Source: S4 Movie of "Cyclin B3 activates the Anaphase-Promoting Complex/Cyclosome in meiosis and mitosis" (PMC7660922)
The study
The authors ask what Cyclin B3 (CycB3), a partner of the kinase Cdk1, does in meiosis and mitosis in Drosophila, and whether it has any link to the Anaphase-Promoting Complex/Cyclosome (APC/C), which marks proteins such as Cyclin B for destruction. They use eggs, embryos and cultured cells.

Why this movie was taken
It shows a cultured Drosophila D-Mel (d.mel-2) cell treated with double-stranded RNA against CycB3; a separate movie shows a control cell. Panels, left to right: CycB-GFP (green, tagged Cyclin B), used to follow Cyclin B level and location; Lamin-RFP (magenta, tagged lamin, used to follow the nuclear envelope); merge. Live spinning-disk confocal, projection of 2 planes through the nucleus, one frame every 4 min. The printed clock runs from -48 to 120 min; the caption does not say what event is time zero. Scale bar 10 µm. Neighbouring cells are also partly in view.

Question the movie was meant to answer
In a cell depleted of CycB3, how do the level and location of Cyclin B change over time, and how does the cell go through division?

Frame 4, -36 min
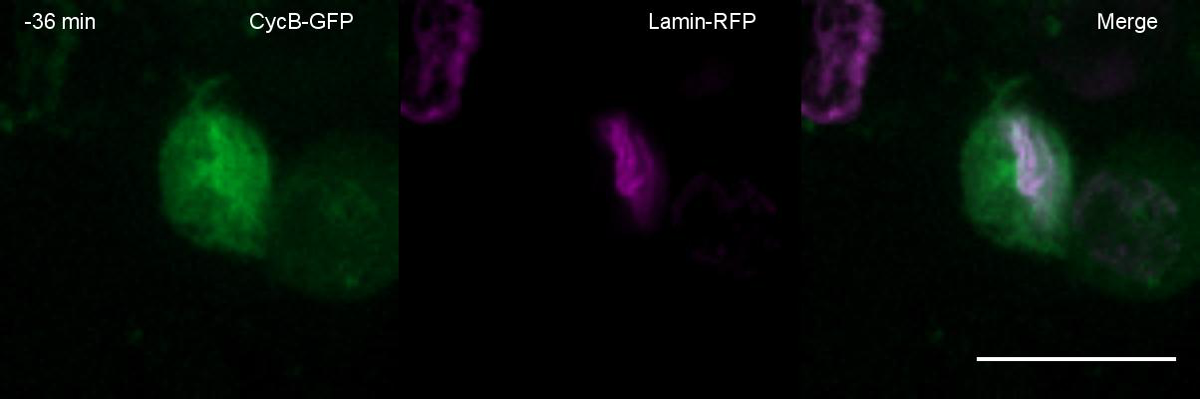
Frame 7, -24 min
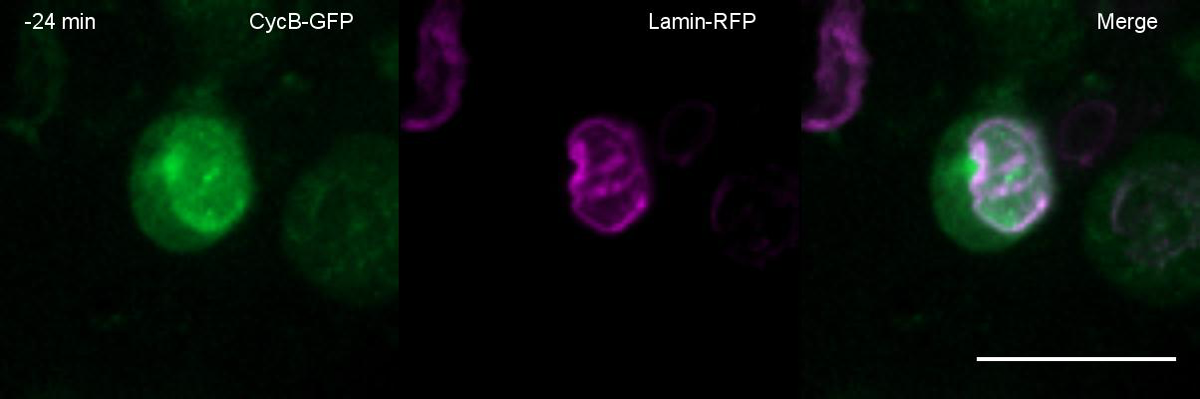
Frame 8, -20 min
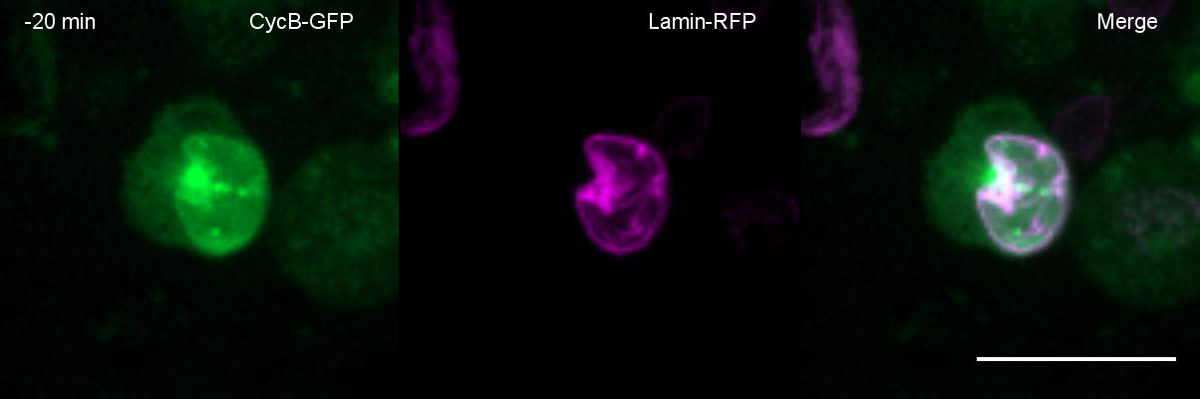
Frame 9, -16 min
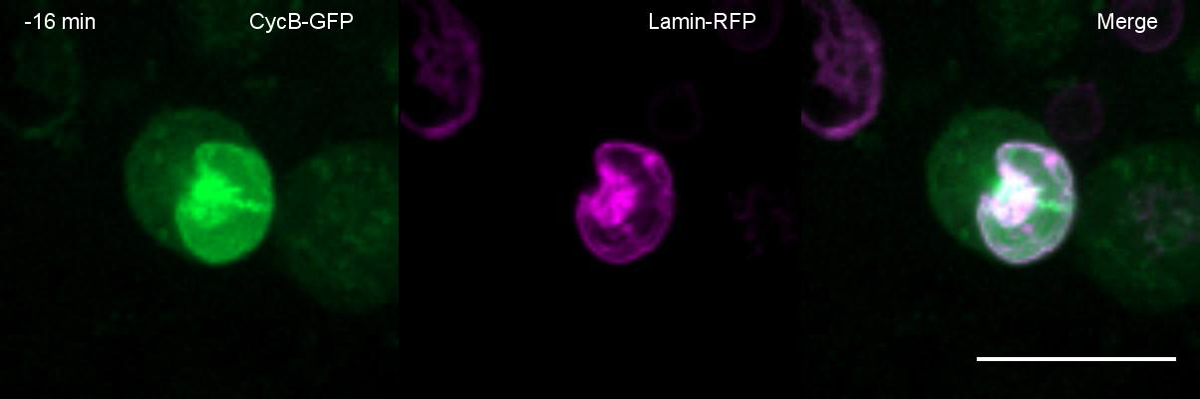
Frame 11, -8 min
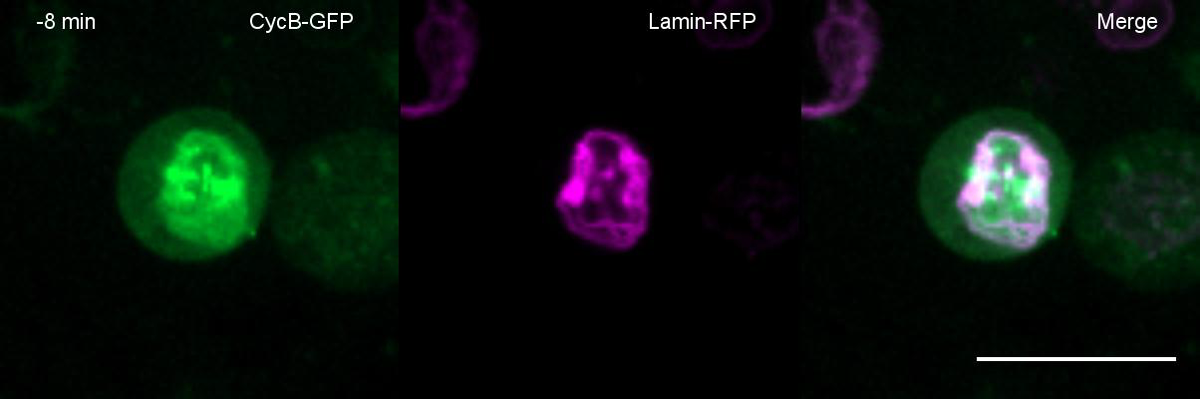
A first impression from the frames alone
A lamin-poor Cyclin B streak crosses the nucleus, and a second lamina mass grows at its far end. Seen: at -20 to -12 min a beaded CycB-GFP line runs from the notch across the nucleus to the far rim, with little Lamin-RFP along most of it, so bleed-through does not explain it. By -8 min a second dense lamina mass lies opposite the first, and the streak is reduced to a short central bar. Inference: this could be a row of Cyclin B-rich chromosomes or kinetochores, a narrow membrane channel carrying cytoplasm or microtubules through the nucleus, or a fold. A transnuclear link between the two future pole sites would be an unusual way of preparing them, because centrosomes normally separate around the nuclear surface. The match with the second mass may be chance.

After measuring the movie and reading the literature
Cyclin B beads briefly line up across nucleus
In one fly cell about to divide, spots of the protein Cyclin B briefly line up across the nucleus; they are most likely ordinary chromosome or kinetochore spots seen in a row, though no chromosome marker was imaged to prove it, and they do not lead to the site where the second dense patch of nuclear lining appears.

First, what cannot be tested: the cell has no chromosome, microtubule or membrane marker, so the identity of the streak is inferred. It is one cell and three frames.

In the 20 minutes before nuclear envelope breakdown, this CycB3-depleted cell shows a beaded CycB-GFP line running from the deep lamina notch across the nucleus. Most of it is 1.3-1.7 times brighter than the nucleoplasm beside it and 0.4-0.5 um wide. It is not lamin bleed-through: that would need a slope of 2 or more, and a neighbouring nucleus gives about 0.3. It is not wholly lamin-free, since a weak lamin rise accompanies it in frame 8.

Two parts of the description fail. The second lamina mass does not grow at the far end: while the line is visible, the brightest right-side lamin is 2.0-2.6 um away, and a small spot was there already. They coincide only by frame 12, after rearrangement. Nor does the line shrink to a bar: the frame 11 bar runs across the former line, and bright CycB stays on both sides and persists centrally through breakdown.

A channel of ordinary cytoplasm would look dark, because cytoplasmic CycB is less than half the nucleoplasmic level. The simplest reading is CycB on condensing chromosomes or kinetochores seen in a row. Intranuclear puncta occur in both other CycB-GFP cells, with a short bead row in one, but the full line in neither. Peak alignment is no better than random, though that test is weak and does not pick out the visible streak. Against this reading, most CycB maxima in the nucleus sit on above-median lamin, which keeps a fold or envelope-bound CycB possible. Microtubules entering at the notch are also possible: S2 cells admit them through fenestrations in an otherwise continuous lamina.

The source paper states that CycB-GFP is nuclear in prophase and then on kinetochores and centrosomes, and Fig 2D prints this cell at -16 min without comment on the line. Embryo work reports the same localisation (PMC6261614). What remains new is a transient straight arrangement in 1 of 3 CycB-GFP cells, with no demonstrated tie to CycB3 loss or pole placement. I rate it real as a pattern, probably ordinary in cause, and low in interest.

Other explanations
1. Lamin-poor fold or membrane invagination with CycB on its envelope, about 18%. For: deeply notched nucleus, lamin rise on the line in frame 8, many CycB maxima on lamin-rich sites, known CycB enrichment at the nuclear rim. Against: no lamin ridge of its own in frames 9-10; visible folds run at other angles.
2. CycB-bearing microtubules entering at the notch, with or without a link to the second pole, about 11%. For: a CycB focus just outside the lamina at the notch (frame 7), probably a centrosome (inference); CycB on spindle fibres later; S2 astral microtubules enter through fenestrations of a continuous lamina. Against: beaded; far end 2.0-2.6 um from the second lamina mass; line angle 5, 9, 26 degrees against 40-62 for later fibres, inconclusive because the nucleus rotates.
3. Channel of plain cytoplasm, about 1%: cytoplasmic CycB is a third to under half of nucleoplasmic, so it should look dark.
4. Bleed-through, saturation or compression, about 2%: needs a slope of 2-8 where about 0.3 is measured. Compression not tested separately.
Other causes, about 3%.

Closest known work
Nearest: PMC6261614 (opened): in Drosophila embryos Cyclin B-GFP accumulates in nuclei, is enhanced at the nuclear rim at NEB, and is enriched at kinetochores and centrosomes. Same localisation; differs in cell type, and no aligned beads in passages read. 
PMC7660922 (source, opened): same cell and localisation statement, no line. What is left as new is only a transient straight arrangement of beads in 1 cell.
PMC6003134 (opened): S2 cells; lamina continuous except at fenestrations penetrated by microtubules in 16% of 160 prometaphases, with folds and invaginations there. Bears on the lamina masses; no Cyclin B or transnuclear link in passages read.
PMC3594322 (opened): human cyclin B1 on mitotic chromosomes and unattached kinetochores; its chromosome motif is not found in Drosophila.
PMC9243388 (abstract opening only): nucleoplasmic reticulum.

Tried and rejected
Elongation of thresholded CycB features: not specific; S5 gives 49 x 12 and 54 x 12 px, S3 54 x 30 px. So absence in S3 and S5 rests on viewing.
Collinearity of CycB peaks against random positions: no excess in any of 27 frames over three cells (smallest p 0.67). Limits: detected peaks are at least 5 px apart while random ones may be closer, beads in the line fuse, and the visible streak is not picked out, so it is not a proof of chance.
CycB maxima against lamin: most lie on above-median lamin, which weakens the chromosome reading.
Spindle-axis comparison: inconclusive. S1 and S2 histone frames: condensing prophase chromatin, cannot be matched to this cell.

